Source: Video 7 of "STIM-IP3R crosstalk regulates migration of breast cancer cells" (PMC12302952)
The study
The authors use CRISPR/Cas9 to delete the endoplasmic reticulum (ER) calcium sensors STIM1, STIM2 or both in human breast cancer cell lines, and test cell migration and calcium release from the ER through IP3 receptors.

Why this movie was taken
It belongs to a set comparing wild-type, STIM1 knockout, STIM2 knockout and double-knockout cells after the same IP3 stimulus. This one shows STIM2-knockout LM2-4 cells (a highly metastatic lung derivative of MDA-MB-231). Cells carry the calcium indicator Cal-520 (greyscale, brighter when calcium rises), the slow calcium buffer EGTA and caged IP3, in a bath with 70 µM calcium to avoid store-operated entry. A 1-s, 405-nm laser pulse at 10 s (frame 500 of the original recording) uncages IP3. Single panel, TIRF imaging (only the zone near the coverslip), acquired at 50 frames per second for about 70 s; 220 nm per pixel, field about 53 by 44 µm. The bar at lower right is the grey intensity scale (100–350, units not given).

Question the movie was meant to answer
Does the calcium signal change after IP3 uncaging in cells lacking STIM2, and if so when, where and with what spatial pattern?

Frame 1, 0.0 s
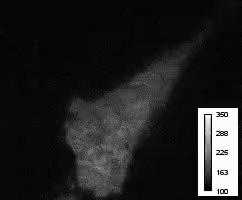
This STIM2-knockout LM2-4 cell is at rest, its IP3 still caged and its IP3 receptors largely unstimulated. Cal-520 is dim across the footprint, near the low end of the intensity scale, with no discrete bright site. The cell is elongated, with a broad body and one long tapering process, as is common in these migratory mesenchymal-like cells. Mild unevenness in the body, and fading toward the process, probably reflect dye and how closely the membrane sits to the glass in TIRF rather than calcium gradients.

Normally pumps (SERCA) load the ER with calcium, and IP3 receptors in its membrane release it when IP3 binds together with cytosolic calcium. Clustered receptors recruit one another by calcium-induced release, producing local puffs; if clusters excite their neighbours, a cell-wide wave follows. EGTA mops up calcium diffusing between clusters, which favours isolated puffs. STIM1 and STIM2 sense ER calcium and, when it falls, gate Orai channels for store-operated entry; STIM2 responds to smaller drops. With bath calcium only 70 µM, entry should contribute little, so the flash at 10 s asks how ER release itself behaves without STIM2, with STIM1 still present.

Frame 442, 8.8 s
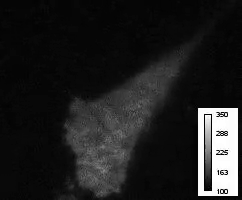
The cell stays mostly at rest before the flash, but one group of IP3 receptors opens spontaneously. At about 6.1 s Cal-520 brightens in a spot about 2 µm across, at the cell margin where the body narrows into the process, from about 150 to 180 on the intensity scale, and is back to rest within about a quarter of a second. That size and speed fit a calcium puff: clustered receptors open together and close, and the calcium is buffered and pumped away before neighbours are recruited. Elsewhere the slightly brighter patches in the body keep their places, which supports the earlier reading that they reflect dye, thickness or membrane contact with the glass.

The otherwise steady baseline fits ER leak and SERCA uptake in balance, with basal IP3 (or a little leaked from its cage) enough to open a cluster only rarely. In other cells, losing STIM2 lowers resting cytosolic calcium modestly (mouse fibroblasts, PMC5983841); that cannot be read here from a single-wavelength dye. Any rise after 10 s can be judged against this nearly quiet baseline.

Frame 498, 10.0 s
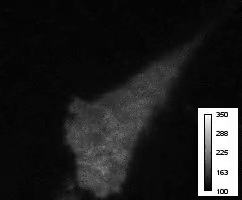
The cell is still largely at rest, but the same small group of IP3 receptors at the margin, where the body narrows into the process, opens again. At 9.4 s Cal-520 brightens there over about 2.3 µm, from about 150 to above 200 on the intensity scale, fades through 9.5 s and is gone by 9.6 s, while the rest of the footprint stays dim.

A brief, confined rise like this fits a calcium puff: a few clustered receptors open together, then close, and diffusion, EGTA and pumps clear the calcium before neighbouring clusters are recruited. Its return to the place that fired at 6.1 s, to within a few tenths of a micrometre, argues for a fixed cluster rather than a chance opening; in other cells puff sites stay put for many minutes (PMC5702060). Basal IP3, or a little leaked from the cage, could have triggered it; a brief local entry event is less likely in low bath calcium. Because the signal is back at rest before 10.0 s and nothing else rises with it, an early start to the flash is an unlikely cause. By 10.0 s no cell-wide response has begun.

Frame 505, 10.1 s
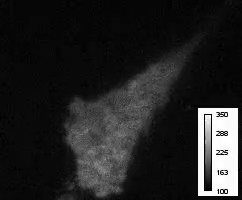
The cell has begun to respond to the flash. Between 10.0 and 10.1 s Cal-520 jumps across body and process together, by about 10 units on the intensity scale, some twenty times the earlier frame-to-frame flicker. No front carries it across the cell. On top of the even rise one spot about 2.4 µm wide flares at the margin of the narrowing body, about 5 µm from the site that was active before the flash, so the first receptor cluster has probably already opened.

The even part is ambiguous. A near-simultaneous step in the whole footprint could be many scattered receptor openings as IP3 appears everywhere, but fluorescence excited by the 405-nm light would look the same, and the cell-free glass also brightens slightly at this moment. The light cannot explain the confined spot so easily, because it illuminates the surroundings too. About 0.1 s into a 1-s pulse, IP3 should still be accumulating, and receptors need both IP3 and calcium bound before they open.

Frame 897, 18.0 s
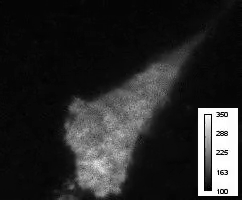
The cell is releasing ER calcium in two ways at once: a flurry of local puffs, and a slow build-up throughout body and process. Within a second of the flash the first large burst starts at the edge of the body's end away from the process (10.8 s), fills some 8 µm of that end by 10.9 s, and spreads faintly into mid-body before fading within about 0.3 s. Neighbouring clusters were thus probably recruited, but no wave crossed the cell. More than 25 separate flashes follow or accompany it by 18.0 s, for example in mid-body at 12.5 s, near the body's end at 13.2 s and 15.3 s, and at the margin site active before the flash at 15.9 s. Most are about 2–5 µm wide and gone within about a quarter of a second.

Between flashes Cal-520 keeps climbing, fairly steadily, to 18.0 s. A rise that outlasts the 1-s pulse cannot be fluorescence excited by the 405-nm light. It probably combines calcium left by puffs with release too scattered to see, outpacing SERCA and EGTA.

The bright patch in the body's end at 18.0 s was already brighter at rest, but flashes recur there (10.9, 15.3 and 18.0 s), so it probably overlies a release site as well as uneven dye or contact. Without STIM2, receptor clusters still fire.

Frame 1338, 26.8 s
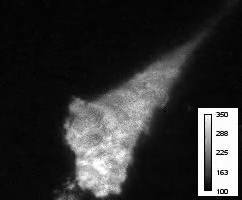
The cell is still releasing ER calcium faster than it clears it, with puffs riding on a steadily rising background. About 25 distinct flashes occur in this interval, in the body and along the narrowing margin. The largest, at 19.1 s, lights about 6 µm of the body's end almost to the top of the scale and is gone by the next moments; mid-body fires at 18.7 and 23.6 s. At 25.5–25.8 s clusters across the body's end fire together over several micrometres while a separate site flares near the base of the process. These bursts stay regional: nearby clusters join in, but no front crosses the cell, as expected if EGTA weakens coupling over longer distances. A patchy fringe just outside the body's end brightens with that burst, so it probably belongs to this cell rather than a neighbour.

Between flashes the background climbs fairly steadily to 26.8 s in body and process. IP3 probably persists; some caged analogues release a slowly degraded IP3. EGTA may also be filling, so that more of each release reaches the dye. A little STIM1-gated entry is possible, but less likely in 70 µM calcium.

The brightest patch in the body's end keeps its place and also flashes repeatedly (about 18.6, 19.8, 21.0, 23.0 and 23.9 s). It is therefore probably a true release site lying where dye or membrane contact is already favourable.

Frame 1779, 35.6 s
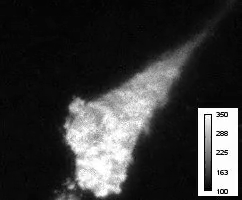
The cell is still accumulating calcium about 25 s after the pulse should have ended, so release continues to outpace SERCA uptake and export across the plasma membrane. Cal-520 climbs nearly steadily from 26.8 s, with at most a brief slowing around 33–34 s, to its highest level yet at 35.6 s in body and process. The footprint barely changes, so spreading or a broad change in contact with the glass is an unlikely cause.

Puffs continue, about two per second among the moments examined: in mid-body at 27.9 s, in the body's end at 31.0 s and at the margin near the base of the process at 35.1 s. Fewer are seen in the body than before, while the narrowing margin stays as active. Part of the body's end now reaches the top of the displayed scale, which hides some flashes there, and a brighter background makes all of them harder to see; but clusters in the body may also be falling quiet as the ER loses calcium. In HEK cells puffs wane during the rise through partial ER depletion while diffuse release carries calcium on upward (PMC7253181), and this cell may be doing something similar.

A dimmer patch in mid-body brightens but keeps its place, favouring fixed differences in dye, ER or membrane contact. No front crosses the cell. The lack of decline suggests that IP3 persists and the ER is not exhausted, although EGTA or weak clearance could also keep calcium high.

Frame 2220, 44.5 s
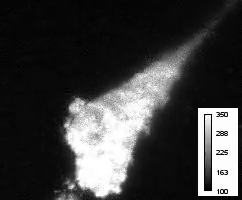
The cell appears to be reaching a balance, with calcium removal by SERCA and plasma-membrane export beginning to match release. Cal-520 keeps climbing from 35.6 s to about 40 s, then changes little through 44.5 s in the base of the process, where it is still below the top of the scale. Much of the body is now at that ceiling, so a continuing rise or a flash there would be hidden.

Receptor clusters are still firing. Brief spots about 2–3 µm wide flare along the narrowing margin and just inside it, at 37.5, 42.1 and 44.2 s among others, and they come back to the same few places. The balance is therefore dynamic: IP3 is evidently still present and the ER can still supply puffs near the process. Each flash is smaller against the high background than the early ones, which could mean less calcium released, or only that the dye is nearer its limit.

Diffuse release is probably slowing as the ER loses calcium, IP3 is broken down and high cytosolic calcium inhibits receptors, while the same calcium speeds up the pumps. The movie cannot separate these. The dimmer spots in the body keep their places, so they probably mark raised membrane or organelles that exclude dye. No front crosses the cell: the response without STIM2 is slow and cell-wide, with puffs upon it.

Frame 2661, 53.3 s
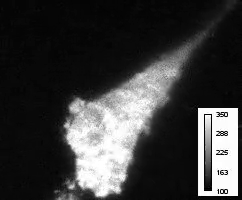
The cell has passed its calcium peak and is beginning a slow recovery, with removal now slightly outpacing release. Cal-520 holds its plateau to about 48–49 s, then dims modestly through 53.3 s. The base of the process, which was below the display ceiling, loses signal, and parts of the saturated body drop back into range. Body and process fade together, with no retreating front.

Release has not stopped. At least a dozen brief flashes occur in the narrowing region, including one at the margin at 47.1 s and repeated ones, to 51.0 s and beyond, at a site just inside it. Some receptors there still have IP3 bound and ER calcium to release. Flashes are rarely seen in the body, but much of it is still too close to the ceiling for their absence to mean that its clusters are silent.

Overall receptor opening is probably waning as IP3 is broken down, the ER empties, or high calcium inhibits the receptors, while SERCA and plasma-membrane pumps keep working. EGTA giving back bound calcium would slow the fall. Dye bleaching under continuous illumination could contribute, so the small drop alone does not prove clearance. The dim spots re-emerge in the same places, again favouring fixed structure. The earlier balance was a broad peak of roughly eight to nine seconds, although saturation hides its true height in the body.

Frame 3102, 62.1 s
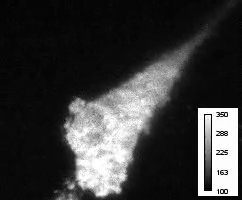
The cell continues its slow recovery, clearing calcium a little faster than its IP3 receptors and EGTA return it to the cytosol. Cal-520 falls gradually in mid-body and the base of the process, and less of the body sits at the display ceiling by 62.1 s. The end of the body away from the process remains brightest and partly saturated, so its decline is harder to judge. No retreating front is visible.

Receptor clusters now fire less often: about six clear flashes in nearly nine seconds, all in the narrowing region toward the process. At 54.7 and 57.4 s they lie within about 1 µm of the site that was active before uncaging, so that cluster still has IP3 and releasable ER calcium. The slowing, also seen in the base of the process, which is not saturated, fits falling IP3 or a less filled ER.

About 50 s after the pulse should have ended, calcium is still far above rest. Residual receptor opening and calcium unloading from EGTA probably prolong the decline while SERCA and plasma-membrane pumps work against them. The steady pre-flash baseline argues against rapid dye bleaching, but slow bleaching could still contribute. This cell's response is a slow, cell-wide rise carrying many local puffs, followed by a still slower recovery; one cell cannot show what STIM2 loss changed.

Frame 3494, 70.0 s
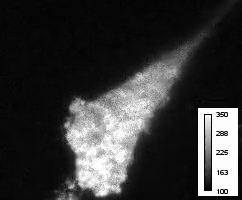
The cell is still slowly clearing calcium when the recording ends, about a minute after uncaging, and remains far above rest, having lost only about a fifth of its measured rise. The recovery is not smooth: Cal-520 lifts slightly in the body, peaking near 64 s, while the far process hardly changes; it then falls through 70.0 s in body and process. A short spell of extra release in the body could cause the lift, though it is small and a slight focus change cannot be excluded. The end of the body away from the process drops further into range, so the decline involves this region too. No front retreats across the cell.

Occasional puffs continue, about seven in eight seconds, all in the narrowing region, with clear ones at 65.1 and 67.5 s. Some receptors are therefore still opening to persistent IP3, and SERCA and plasma-membrane pumps are probably winning only narrowly against this release and calcium returning from EGTA; slow bleaching could add to the fall. The mottling in the body keeps its place, fitting fixed structure.

This STIM2-deficient cell therefore responds to IP3 with many local puffs on a gradual, cell-wide rise, a peak at roughly 40–49 s and incomplete recovery. One cell cannot show whether STIM2 loss altered the response's size or timing.

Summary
SERCA pumps load the ER with calcium, and IP3 receptors release it when they bind IP3 and cytosolic calcium. Clearance by SERCA and plasma-membrane pumps opposes this release, while EGTA slows calcium's spread. Before uncaging, this STIM2-knockout cell was nearly quiet, except that one site at the margin puffed at 6.1 and 9.4 s. At 10.1 s Cal-520 stepped up across the cell, partly perhaps from the 405-nm light, and a local flash appeared at the margin. From then on two patterns ran together. Brief flashes, mostly 2–5 µm wide and gone within about a quarter of a second, recurred at fixed places, sometimes merging into regional bursts of up to about 8 µm. Beneath them Cal-520 rose nearly steadily in body and process to a broad peak at about 40–49 s, partly hidden by display saturation, then fell slowly, losing only about a fifth of its rise by 70.0 s. Flashes were commonest during the rise, later persisted mainly in the narrowing region toward the process, and became sparse after about 53 s. Lingering IP3 probably sustained both patterns; receptor inhibition, ER depletion or IP3 breakdown may have ended the rise. In 70 µM calcium, STIM1-gated entry probably contributed little. None of these processes was measured separately.

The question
Yes: calcium changes immediately after uncaging, as frequent local puffs on a slow, cell-wide rise, with no wave crossing the cell. On the displayed scale the cell's mean goes from about 160 at rest to about 300 at the peak, an underestimate because the body saturates. Puffs occur in the body and along the narrowing margin; their early loss from the body is uncertain for the same reason, but their slowing after 53 s is also seen in the unsaturated base of the process. Puff counts are minimum values, because only about one frame in six was examined. The wild-type, STIM1-knockout and double-knockout LM2-4 movies of the set also show puffs on a slow rise to a high plateau or peak. The wild-type example rises far less (about 150 to 165), but with one cell each, and dye loading and IP3 dose unknown, this does not show what STIM2 loss changes.

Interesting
1. The margin site that puffed at 6.1 and 9.4 s, before the flash, fired again after it, within about 1 µm, to the end of the recording. It probably marks a fixed receptor cluster primed by basal or leaked IP3; in HEK cells puff sites stay put for many minutes (PMC5702060). Confidence in the recurring site is high; in its trigger, low. Recordings without caged IP3 and with receptor block would test this.

2. Calcium kept rising for some 30 s after a 1-s pulse, although each puff was brief. In HEK cells puffs supply only a small part of the global signal and end before its peak, while diffuse release sustains it (PMC7253181). Here puffs outlasted the peak near the process, perhaps because EGTA slows ER emptying or because IP3 persists. The time course is well supported; its cause is not. Varying EGTA, measuring ER calcium and blocking SERCA could separate these; a flash without caged IP3 would control for light effects.

3. Dim spots in the body kept their places through rise and recovery. They probably reflect organelles or raised membrane, but local uptake, perhaps by mitochondria, is possible. Confidence in fixed structure is high; in its identity, low. Membrane, ER and mitochondrial markers, with a calcium-insensitive dye, would help distinguish these.

